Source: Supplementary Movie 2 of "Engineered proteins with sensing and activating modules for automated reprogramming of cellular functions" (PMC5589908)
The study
The authors build proteins that combine a FRET sensor of tyrosine phosphorylation with an enzyme (here the phosphatase Shp2), fuse them to SIRPα, the macrophage receptor for the "don't eat me" ligand CD47, and test them in macrophages.

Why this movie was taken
It tests the fusion, SIRPα Shp2-iSNAP, in live RAW264.7 mouse macrophages. Imaging starts before stimulation; 4 µm polystyrene beads coated with CD47 plus IgG are then added. The sensor carries ECFP (donor) and YPet (acceptor); it is designed so that phosphorylation of its SIRPα-derived peptide raises the FRET/ECFP ratio. Top left: ratio image, cold colours low and hot colours high; pixel brightness follows ECFP intensity. Top right: greyscale fluorescence, channel not stated. Bottom left: DIC, showing cells and beads. Bottom right: empty. The supplied legend mentions only ratio and DIC panels, in a different arrangement. Widefield microscope; no clock or scale bar, and frame interval not given.

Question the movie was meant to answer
Does the sensor's FRET/ECFP ratio change when CD47 and IgG beads are added, and if so when and where in the cell?

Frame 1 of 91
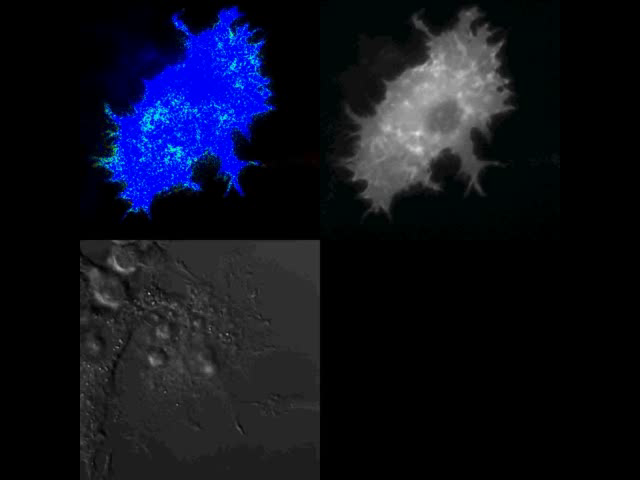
This macrophage is at rest, with little of its reporter phosphorylated. In normal macrophages, IgG on a target clusters Fcγ receptors, and Src-family kinases and Syk then drive actin-based engulfment. CD47 on the same target engages SIRPα, whose phosphorylated cytoplasmic tyrosines recruit Shp1 and Shp2 to restrain it. The fusion puts a phosphorylatable SIRPα peptide, a FRET pair and Shp2's phosphatase behind SIRPα. Phosphorylation should make the peptide bind the sensor's SH2 domain, raising FRET/ECFP and freeing the phosphatase from inhibition. Beads carrying both ligands therefore test whether the kinases switch the protein on, and whether they do so only at the contact.

For now the ratio is low across nearly the whole cell. The slightly higher speckles lie in patches beside the nucleus and at thin margins, where weak signal makes the ratio noisy, so they need not mean local phosphorylation. The fusion reaches the spiky protrusions, as a membrane receptor should, while the nuclear region is dim. Bright structures around the nucleus are probably fusion in secretory or endosomal membranes. The cell is spread and adherent, and DIC shows neighbouring cells and granular or vesicular contents but no bead I can identify with confidence, consistent with the pre-stimulation baseline.

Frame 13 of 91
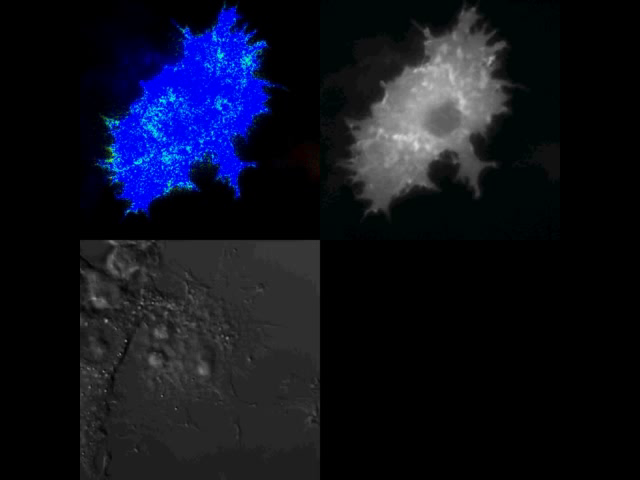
The macrophage keeps reshaping its edge while the fusion stays largely unphosphorylated. The forked process beside the deep notch in its margin draws back to a single tip, the hooked process at the upper end thins, and a fine filament reaches out from the opposite side. Turnover of actin-based protrusions is probably responsible, as in other resting macrophages, which probe their surroundings without a target.

The ratio remains low through this remodelling. The slightly higher speckles shift among the perinuclear patches and thin margins without building into a lasting focus, so everyday edge movement, and any basal Src-family activity supporting it, does not detectably switch the sensor on. The bright structures around the nucleus also rearrange, which fits moving secretory or endosomal membranes, though a small focus change could contribute. DIC still shows no clear bead on the cell, so this extends the baseline and says nothing yet about CD47 or IgG.

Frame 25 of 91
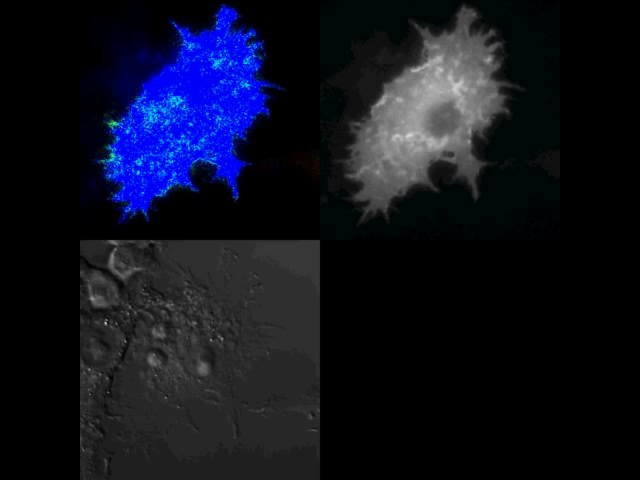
The macrophage is still probing its surroundings without broadly switching on the sensor. Spikes at its lower end and beside its upper lobe lengthen, and the fine filament on the side nearest the nucleus becomes sturdier. The deep notch rounds out while small dark gaps appear in the cytoplasm just above it, separated by bright strands. Probably a ruffle or thin veil is folding there and trapping gaps, though macropinosomes or vacuoles are alternatives. The bright line along the opposite margin also fits a membrane fold, where stacked membrane would carry more fusion.

A thin rim of slightly higher ratio now outlines the notch. Local Src-family activity at a moving edge could cause it, but so could edge motion between the two channel exposures. DIC shows a short curved edge nearby but no refractile sphere, so I would not call this a bead contact. The persistent perinuclear patch and the spiky margin remain modestly raised, much as before, with no sustained, spreading response.

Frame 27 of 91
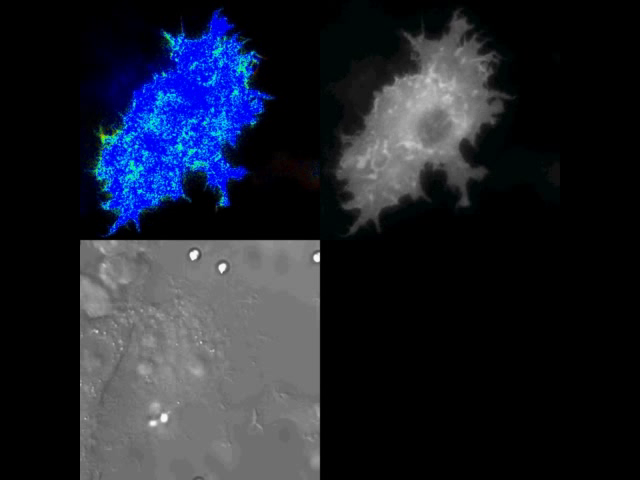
The beads have now reached the macrophage, and more of its SIRPα fusion appears phosphorylated, although the rise is still modest and diffuse. DIC shows bright refractile beads near the upper lobe and a small cluster over the lower cell body. Blurred discs elsewhere are probably beads still settling, so overlap in this view does not prove binding.

Higher-ratio speckles have multiplied through the cell body and along both margins, rather than forming a clear focus beneath a bead. Early Fcγ receptor signalling through Src-family kinases could be phosphorylating the sensor at the first contacts and beyond them. However, the whole field shifted and its focus may have changed when beads were added, so one raised frame is only provisional evidence.

The fusion also outlines a new ring-like membrane structure in the lower cell. This could be a curling ruffle, a macropinosome or a nascent cup, but no bead clearly lines up with it, so engulfment is not established.

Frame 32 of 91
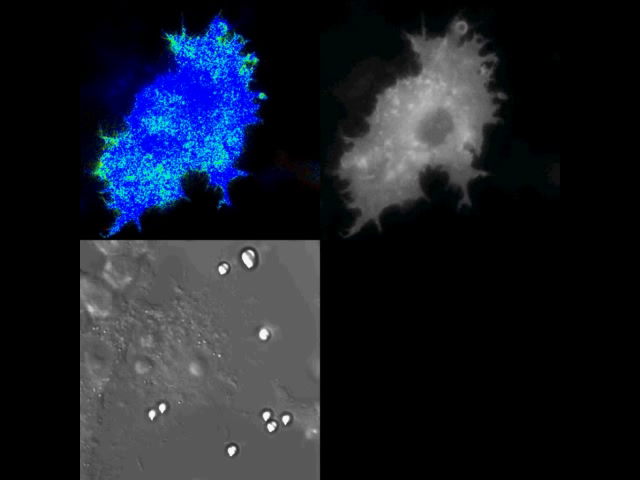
The macrophage is now wrapping its membrane around a bead. In DIC, one bead has stayed over the tip of the upper lobe while others moved or settled, and SIRPα fusion now forms a ring of about bead size there, where none was visible before. This is probably an early phagocytic cup driven by Fcγ receptor signalling, although light bent by the bead could exaggerate the ring. A second bead on the side margin coincides with a small knob of fusion.

The ratio is modestly raised at both contacts, as expected if Src-family kinases phosphorylate the sensor where IgG and CD47 meet the cell. It also rises across the lower body and upper lobe, and similarly high margins have no bead, so the response is not confined to contacts. Thin-edge noise remains a concern.

The lower-cell ring has vanished, which weakens the earlier idea of a nascent cup and favours a transient ruffle or macropinosome, though the focus also appears to have changed. Two beads remain over that region without clear rings, so proximity alone does not show engulfment.

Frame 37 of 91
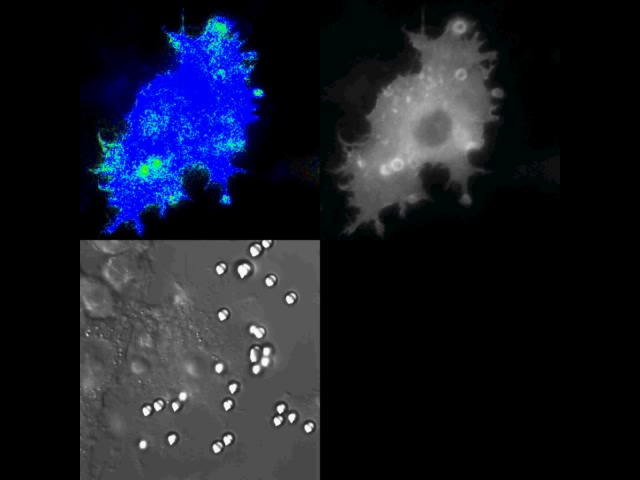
The macrophage's response has become focal: the SIRPα fusion is now phosphorylated most clearly where beads touch the cell. The two beads over the lower body, probably the same pair that lacked rings before, now sit in bright rings of fusion with the highest ratios in the cell. The upper-lobe ring persists with a stronger signal, and new beads on the upper body, lower margin and a process tip coincide with raised spots.

Probably Fcγ receptor clustering recruits Src-family kinases while CD47 holds the fusion at the same contacts. Extra membrane in a cup would brighten the rings, but should not by itself raise a ratio, though bead optics might contribute. Some overlying beads still show little response, perhaps because they landed recently or are not bound.

Between contacts the ratio has fallen back, so the earlier diffuse rise was transient or partly a focus effect. The rings fit phagocytic cups, but completed uptake and Shp2 activity are not shown.

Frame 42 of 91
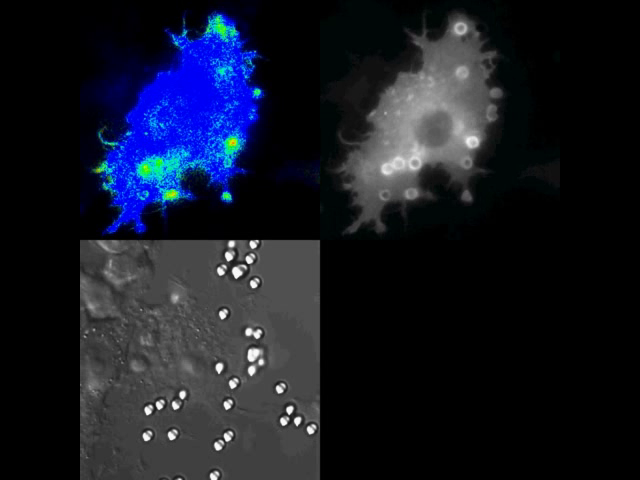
The macrophage is enclosing more beads, and phosphorylation of the SIRPα fusion is building contact by contact rather than across the whole cell. The strongest response is now at the bead beside the nucleus near the side margin, where a modest patch has become a bright ring with the highest ratio in the cell. The lower-margin contact also rises sharply, and the process-tip contact more modestly. Probably, engaged Fcγ receptors keep Src-family kinases active there while CD47 retains the fusion.

A third bead beside the lower-body pair now has a ring, within a broader raised zone. A bead that was still blurred near the lower margin has settled and shows only a faint, low-ratio ring. This supports the idea that weak contacts are often recent, with membrane wrapping or receptor gathering perhaps preceding strong phosphorylation. The older upper-body ring stays only modestly raised, so a bead and ring do not by themselves produce a high ratio. Another bead near the nucleus remains unresponsive, and no complete internalisation is shown.

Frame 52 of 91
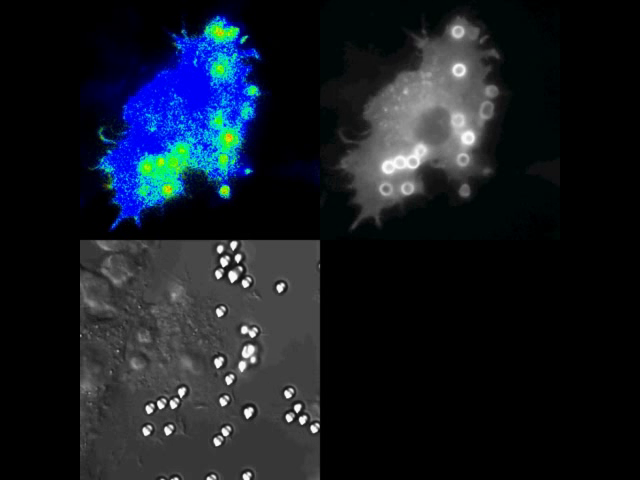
The macrophage is recruiting the late contacts into its response, and phosphorylation of the SIRPα fusion now reaches beyond the rings into the cytoplasm and membrane around them. The upper-body ring, long only modestly raised, brightens and its ratio climbs, so its weak signal reflected a delay rather than a contact that could not respond. The previously unresponsive bead beside the nucleus and a fourth bead next to the lower-body trio also gain rings and raised ratios. Both sharpen in DIC as this happens, probably because they are sinking into cups, though beads reaching the focal plane would also make rings clearer.

The bead near the side margin stays among the strongest, suggesting sustained kinase activity or a near-plateau there. The raised zone links neighbouring contacts while the bead-free side stays low, which fits local spread of kinase activity or phosphorylated fusion, although widefield blur contributes. Shp2's effect on uptake remains untested here.

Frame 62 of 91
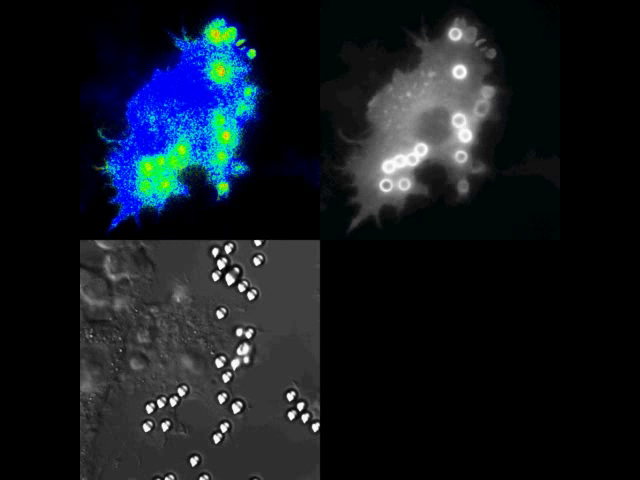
The macrophage is both capturing new beads and strengthening its late contacts. A bead that lay free beyond the upper margin moved in by more than two bead diameters and now sits against a thin edge fold, where a bead-sized patch of SIRPα fusion with a raised ratio has appeared. The bead at the process tip has crept toward the cell by only about a third of a bead diameter, roughly 1.3 µm, as the process shortened and broadened. Actin-based retraction is probably pulling it in, as filopodia do with bound targets in other macrophages.

The faint contact near the lower margin now has a bright ring and a higher ratio, another delayed response. The upper-body contact gains a wider raised halo. The hot spot at the neighbouring lower-margin bead has shrunk modestly, however, so phosphorylation there may be passing its peak, perhaps through dephosphorylation; focus could also contribute. Contacts therefore seem to run on separate clocks, while the bead-free side stays low. Sealed phagosomes are still not demonstrated.

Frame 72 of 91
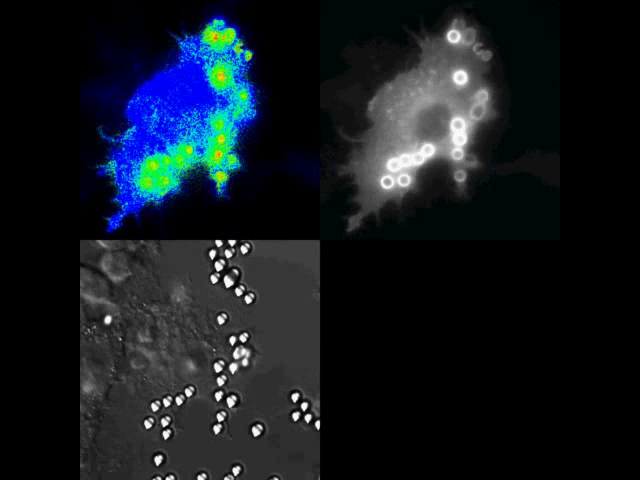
The macrophage is drawing its captured beads inward. The process-tip bead travels nearly a bead diameter toward the cell body, more of it late in the interval, with a companion bead following. The upper-body and side-margin contacts also shift inward by almost half a bead diameter and the column beside the nucleus tightens, while the bead-free edge barely moves. Actomyosin contraction is a likely cause; if some cups have sealed, dynein could also carry phagosomes along microtubules.

Phosphorylation keeps its local timing. The lowest bead in that column, previously modest, becomes one of the hottest, and the process-tip contact rises slightly. The lower-body group has mostly levelled off, except for its formerly faint lower-row contact, which still climbs. Src-family and phosphatase activity may be nearing balance at the older contacts while kinases still gain at the younger ones. A bead over the small side process also acquires a clearly raised ratio.

At the upper edge, the fold has become a C-shaped band of fusion around a bead, probably an open cup. A bead newly arrived at the lower margin has no clear ring, so proximity alone still does not trigger the response.

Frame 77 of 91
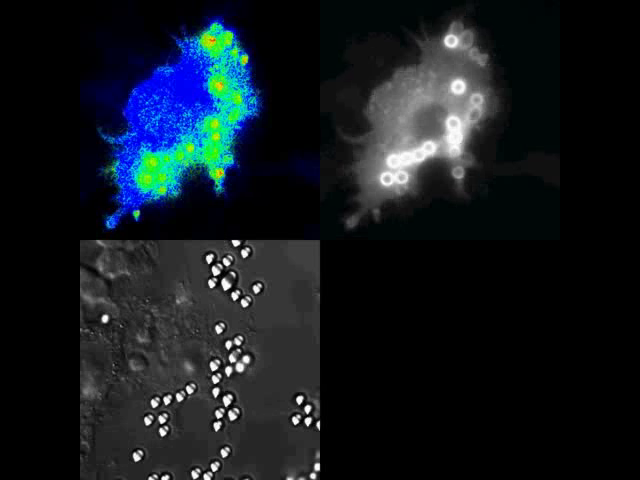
The macrophage is still recruiting contacts at its edge while carrying captured beads inward. Near the tail, a loose bead has probably shifted sideways to meet the cell, and a small patch of SIRPα fusion with a raised ratio has appeared there. A thin protrusion may have caught it. The bead that lacked a clear ring at the lower margin now has a raised spot and a faint rim of fusion, another delayed response. By contrast, a bead newly lying beside the process-tip bead has no ring.

The upper-body contact moves almost a bead diameter toward the nucleus, much farther than the nucleus shifts, supporting active transport or contraction. Its ratio stays high, so movement does not require dephosphorylation. The lowest contact in the nuclear column cools, while the bead at the column's top warms and the process-tip contact stays among the hottest. The local kinase–phosphatase balance may be shifting, but the column's rings now crowd together and merge, so blur between neighbours or slight refocusing could contribute. The C-shaped upper band rounds up with its raised ratio kept, which would fit a cup closing around its bead, although defocus remains possible.

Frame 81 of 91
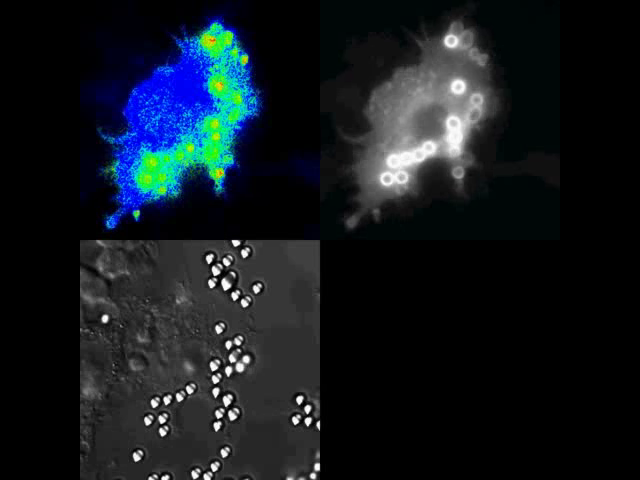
The macrophage shows no visible change over this interval: every bead, ring of SIRPα fusion and raised-ratio spot stays where it was. Even the fine speckle in the ratio signal and the slender edge processes repeat, although both differed in every earlier view. A living cell imaged afresh would not do this: the movie is holding a single image, as it has held each earlier image for about five frames. The stillness therefore cannot be read as a phosphorylation plateau, a balance between kinases and phosphatases, or an end to bead transport.

The state on view remains the one already described. Phosphorylation of the fusion is concentrated at bead contacts and in the cytoplasm and membrane linking them, strongest at the upper-lobe, upper-body and process-tip beads, while the bead-free side stays low. Whether the upper cup closed, whether other cups sealed, and whether the fusion's Shp2 activity altered uptake all remain open.

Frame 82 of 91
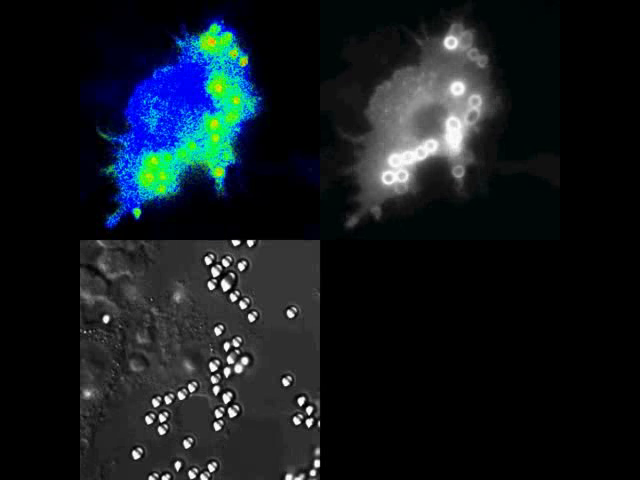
The macrophage is still pulling its captured beads together, and phosphorylation continues to build at some younger contacts. Beads in the upper lobe and at the side margin move slightly inward, and the lower-body row and the bottom of the column beside the nucleus move toward them. These shifts are a fraction of a bead diameter but converge from opposite sides, so stage drift alone would not explain them; cortical contraction or phagosome transport probably does.

The SIRPα fusion's hottest contacts, at the upper-lobe, upper-body and process-tip beads, dip only within their usual fluctuation, so they are best read as holding a high level. Meanwhile the ratio rises more clearly at one upper-edge bead, whose ring sharpens, and at two side-margin beads, with only slight gains around the lowest lower-body beads. Kinases are probably still gaining at these newer contacts, though refocusing could contribute. Beads newly lying beside the upper margin show no response.

Free beads jump position in this single step from one held image to the next, so speeds cannot be judged.

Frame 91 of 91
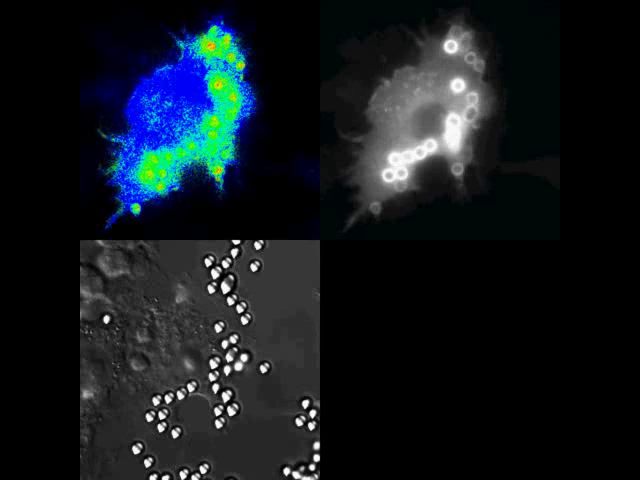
The macrophage is now wrapping the tail bead, one of its latest contacts. The small patch of SIRPα fusion there becomes a bead-sized ring with a raised ratio, and the bead shifts slightly inward as the neighbouring tail process narrows to a thin fibre, probably through actin remodelling and retraction. At the upper edge, the bead in the former C-shaped cup now sits in a distinct, apparently complete ring, although a ring seen in one plane does not prove sealing. Upper-lobe contacts and those beside the nucleus also keep converging, by about a quarter of a bead diameter.

The upper-lobe and upper-body contacts hold their high ratios with only small fluctuations, so phosphorylation appears sustained there. A free bead newly lying beside the lower-body group has no ring.

All of this appears as one step between held images, so no rates follow. Overall, the ratio rises after beads arrive, at contacts and nearby, on separate schedules, while the bead-free side stays low. That fits local kinase activity, but the movie cannot separate IgG from CD47 or show whether Shp2 alters uptake.

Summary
This macrophage carries a SIRPα fusion whose phosphorylation should raise FRET/ECFP and free its Shp2 phosphatase. Bead-bound IgG should activate Src-family kinases through Fcγ receptors, while CD47 holds the fusion at the contact; in human macrophages CD47 does keep SIRPα close to engaged FcγRI, from which it otherwise separates (PMC5379948). Times are frame numbers, as there is no clock. The whole movie holds just 19 images, nearly all for five frames each, so rates cannot be judged.

Through frame 26 the cell reshaped its protrusions without a sustained ratio rise. Beads appear at frame 27 with a modest, diffuse rise, possibly partly a focus effect. By frame 32 a bead-sized ring of fusion suggested an early cup. By frame 37 the response had become focal at several contacts, and by frame 52 raised zones linked neighbouring contacts. Between frames 62 and 77 the upper-body and process-tip beads moved inward by a little over a bead diameter, roughly 4–5 µm, while late contacts were recruited. By frame 91 the tail bead had gained a ring and raised ratio, while the bead-free side stayed low. Rings fit phagocytic cups, but sealing was not shown.

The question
Yes: the FRET/ECFP ratio rises after the beads arrive. The answer is clear for this cell's ratio, but only partial for its cause. Frames 1–26 give a low baseline, frames 27–36 a provisional diffuse rise, and frames 37–91 a growing rise at bead contacts and then in the membrane and cytoplasm between them. The share of the cell above about a third of the colour scale grows from under 1% at baseline to about 28% at the end, with little further gain in the last two images. Roughly half or more of the bead-free side usually sits at the bottom of that scale, so small falls there would be hidden. The highest ratios often lie at bead centres, inside the rings, so bead optics may distort their exact location. Weak contacts that later strengthened argue against a purely optical effect, and dim rings with high ratios argue against a simple brightness artefact. In the study's other movies, red cells and Toledo cells also raise the ratio where they touch. The Toledo contacts do so even with the fusion lacking its phosphatase domain, so the rise does not require the fusion's own phosphatase. Without single-ligand beads, a kinase inhibitor or a phosphorylation-dead sensor, this movie cannot assign the rise to CD47, IgG or phosphorylation.

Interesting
Contacts respond on separate schedules. The upper-body ring was visible before its ratio became high (frames 37–52), so wrapping or receptor gathering may precede strong phosphorylation. Confidence is moderate, because the ring itself brightened as the ratio climbed, and focus and landing times vary. Confocal imaging of synchronised contacts with an actin marker would test this.

The response stays regional: raised zones join contacts, yet the far side remains low (frames 52–91). Phosphorylated fusion may diffuse only locally, or phosphatases may confine it. The pattern is clear, the mechanism speculative, and widefield blur may widen the zones. Phosphatase inhibition and photobleaching recovery of the fusion could separate these possibilities.

Beads move inward while their contacts remain phosphorylated, notably the upper-body contact by frame 77. Transport may therefore begin without sensor dephosphorylation. Confidence in movement is high, because neighbouring structures shifted far less, but low on whether contraction pulls open cups or dynein carries sealed phagosomes. Myosin II or dynein inhibition, with outside-only bead labelling, would distinguish them.

